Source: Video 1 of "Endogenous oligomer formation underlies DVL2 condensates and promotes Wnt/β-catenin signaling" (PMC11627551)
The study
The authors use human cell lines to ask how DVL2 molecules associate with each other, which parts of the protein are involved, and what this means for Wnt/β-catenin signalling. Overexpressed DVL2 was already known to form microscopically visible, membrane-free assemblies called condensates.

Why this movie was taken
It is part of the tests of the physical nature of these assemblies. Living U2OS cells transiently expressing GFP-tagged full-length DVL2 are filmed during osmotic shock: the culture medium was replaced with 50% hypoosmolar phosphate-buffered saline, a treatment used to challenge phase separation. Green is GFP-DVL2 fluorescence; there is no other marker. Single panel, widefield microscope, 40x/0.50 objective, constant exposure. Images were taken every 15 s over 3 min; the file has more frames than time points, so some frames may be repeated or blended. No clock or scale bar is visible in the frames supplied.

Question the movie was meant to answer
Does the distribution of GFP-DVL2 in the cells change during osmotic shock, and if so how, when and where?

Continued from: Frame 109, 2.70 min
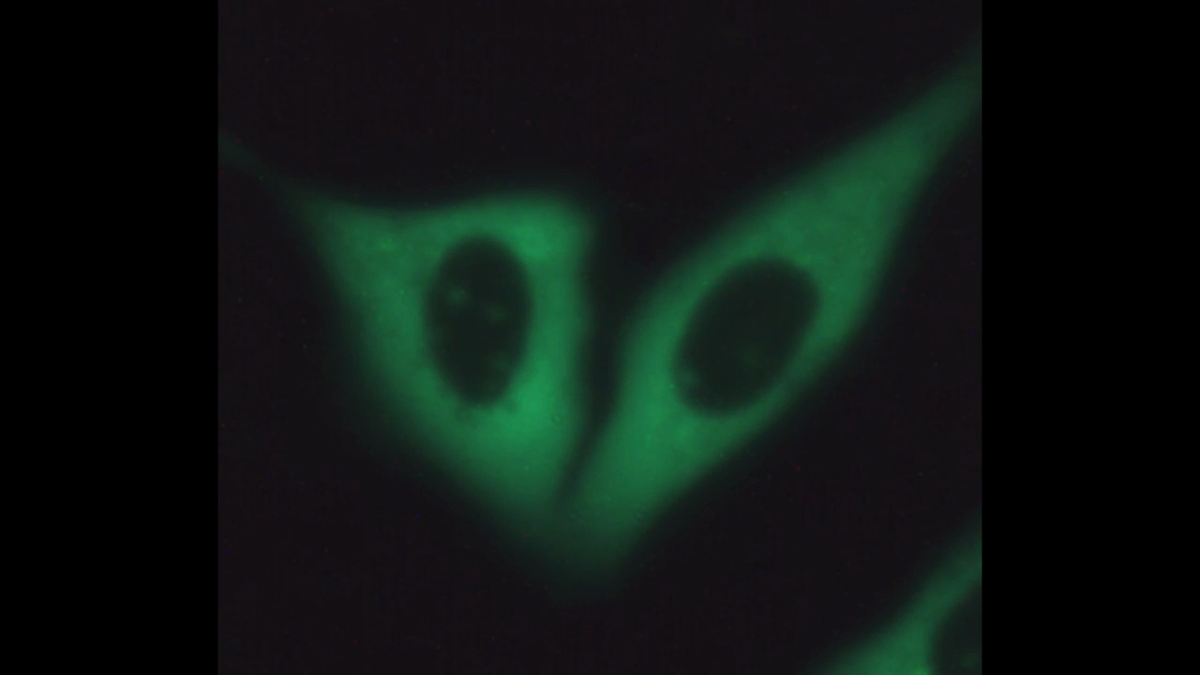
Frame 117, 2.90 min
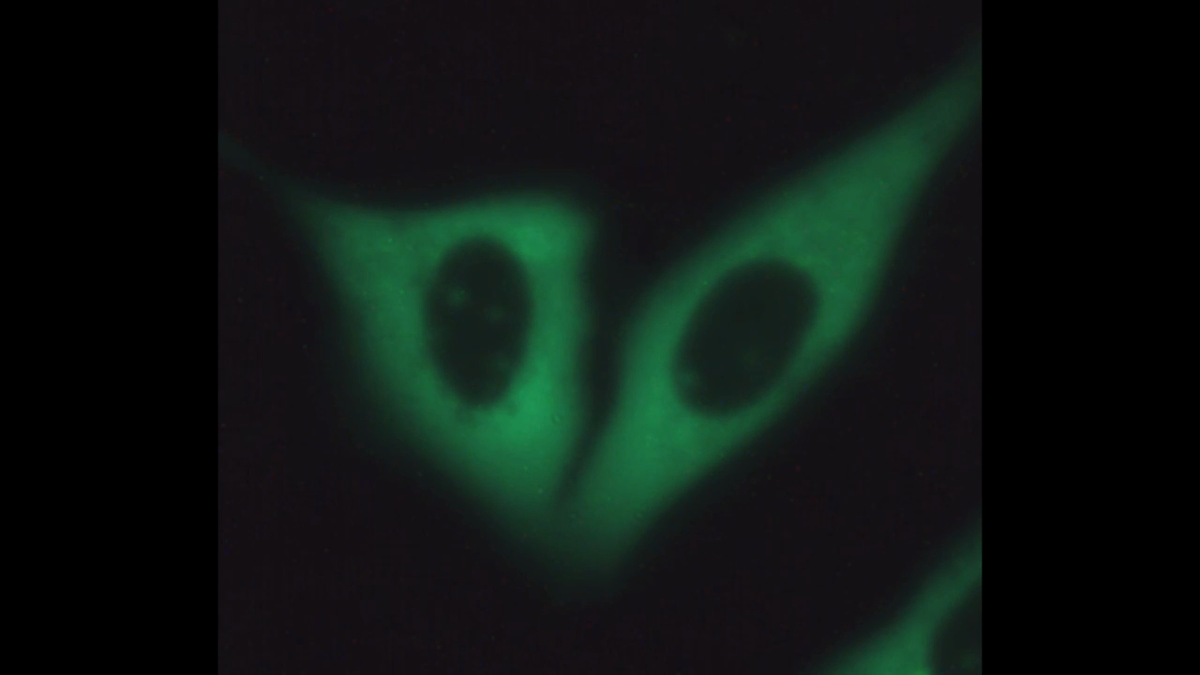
GFP-DVL2 stays dissolved in the cytoplasm of all three cells in what appears to be a new exposure, now more than 100 s after most assemblies had emptied. No puncta re-form around the nuclei, in the processes or where the large body stood, and the cytosolic signal is nearly unchanged. Dispersal therefore lasts far longer than the roughly 30 s that release took, so any volume recovery has not yet restored conditions in which visible assemblies form.

The dark gaps under one nucleus again change shape slightly, as mobile organelles that exclude DVL2 might. In that nucleus the upper speck stays distinct and the second remains faintly visible, but both now hold only about half the contrast they had at 1.00 min. The central and border specks of the elongated cell's nucleus have lost about 80-90% and are close to the noise. The cytosol has dimmed only about 15% in the same time, so slow release of DVL2 explains the specks better than fixed, cytoplasm-filled nuclear folds, although the two that survive could include a tightly held remnant. The nuclei stay dark, and neither cell clearly widens.

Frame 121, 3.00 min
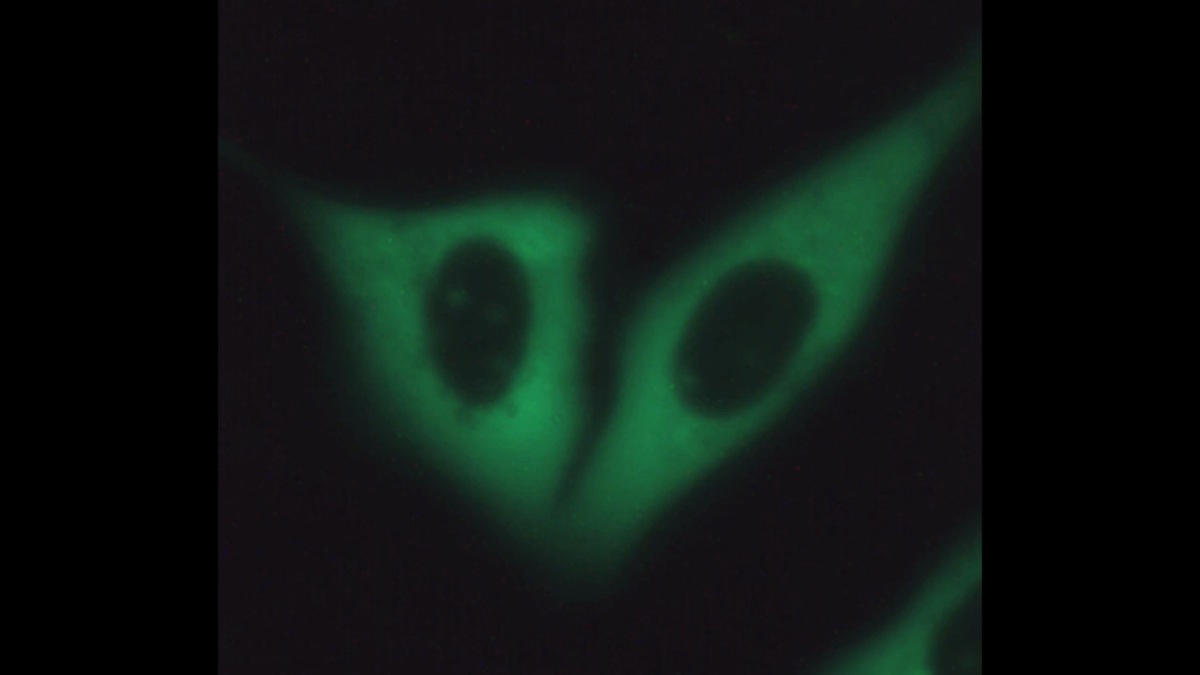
GFP-DVL2 ends the movie dissolved in the cytoplasm of all three cells. In this new exposure, two minutes after most assemblies had emptied, no puncta re-form, the cytosol is at most slightly dimmer, and the nuclei stay dark. The small gaps under one nucleus stand out a little more, as organelles excluding DVL2 might after a small move or focus change.

The upper nuclear speck persists with about half of its contrast at 1.00 min, its lower neighbour with a little less, and the specks of the elongated cell's nucleus are at or near the noise. Slow DVL2 release is the better reading for those that vanish; a tightly held remnant or a nuclear fold remains possible for the two that stay.

Overall, DVL2 left its assemblies within about a minute, most puncta sizes nearly in step at first, with small ones in the taper and processes ahead and the largest body last, while the cytosol brightened. This supports reversible, concentration-sensitive condensates over solid aggregates or vesicles. Dilution of DVL2, salts or crowders could each be responsible, and swelling was never clearly visible. Whether the dissolved protein can reassemble, or still forms small oligomers, was not tested.

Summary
DVL2 is a Wnt scaffold whose polymerising DIX domain and other weak contacts, known from other work [PMC5065529], gather signalling partners. When overexpressed, it forms membrane-free condensates that should exchange with a dissolved pool. At 0.00 min GFP-DVL2 is in close to two hundred cytoplasmic puncta around dark nuclei, with one large perinuclear body. At 0.25 min puncta soften, which could be early release or blur. By 0.50 min puncta have lost about half of their contrast in place while much of the cytosol brightens and total signal hardly changes. By 1.00 min most are gone, the elongated cell emptying first, and by 1.25 min the haze left by the large body has flattened. From then to 3.00 min DVL2 stays diffuse, no puncta re-form, and the cytosol dims slightly, probably by bleaching. Water entry probably diluted DVL2, salts or crowders until weak contacts broke faster than they re-formed, although cell swelling was never clearly visible. The nuclei stay dark throughout.

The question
Yes: GFP-DVL2 changes from punctate to diffuse throughout the cytoplasm of both whole cells and the visible part of a third. Release is clear at 0.50 min (held at 0.65 min), nearly complete by 1.00 min and finished for the large body by 1.25 min; 1.50, 2.25 and 3.00 min show persistence. Most sizes fade nearly in step at first; small puncta in the taper and processes run ahead and the largest body goes last. Faint nuclear specks fade slowly and two remain. The movie answers how, when and where clearly, to within 15 s sampling. It supports phase-separated condensates only partly: there is no isotonic medium-exchange control, no return to normal osmolarity, few cells, and small oligomers would be invisible.

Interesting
1. Faint specks over the nuclei outlast the cytoplasmic puncta. From 1.00 to 3.00 min the two clearest lose about half of their contrast and the elongated cell's specks nearly all, while the cytosol dims about 15%; most stand where a sharp punctum stood at the start. Slow release of DVL2 is therefore likelier than fixed cytoplasm-filled folds, but a slight focus change, folds or a tightly held remnant are not excluded. Confocal imaging with nuclear-envelope and DNA markers, plus photobleaching, would separate these.

2. Puncta of very different sizes lose about the same fraction of their contrast by 0.50 min, yet the largest body empties last and the cells differ in timing. This suggests that a shared change in the cytosol sets the pace for most puncta, with the size of the store mattering only for the biggest. I am confident of the order but unsure of the cause, because blur and display saturation limit the early measurements. Faster imaging with a volume marker, across many cells and graded osmolarities, could relate punctum size and expression to dissolution time.

3. Released DVL2 does not visibly enter the nucleus, even as the cytosol brightens. It may be too large, still oligomeric, or exported; in other work Dishevelled shuttles and accumulates in nuclei when export is blocked [PMC551520]. The exclusion is clear, the mechanism a guess. Blocking export with leptomycin B, and measuring diffusion by fluorescence correlation spectroscopy, would test this.

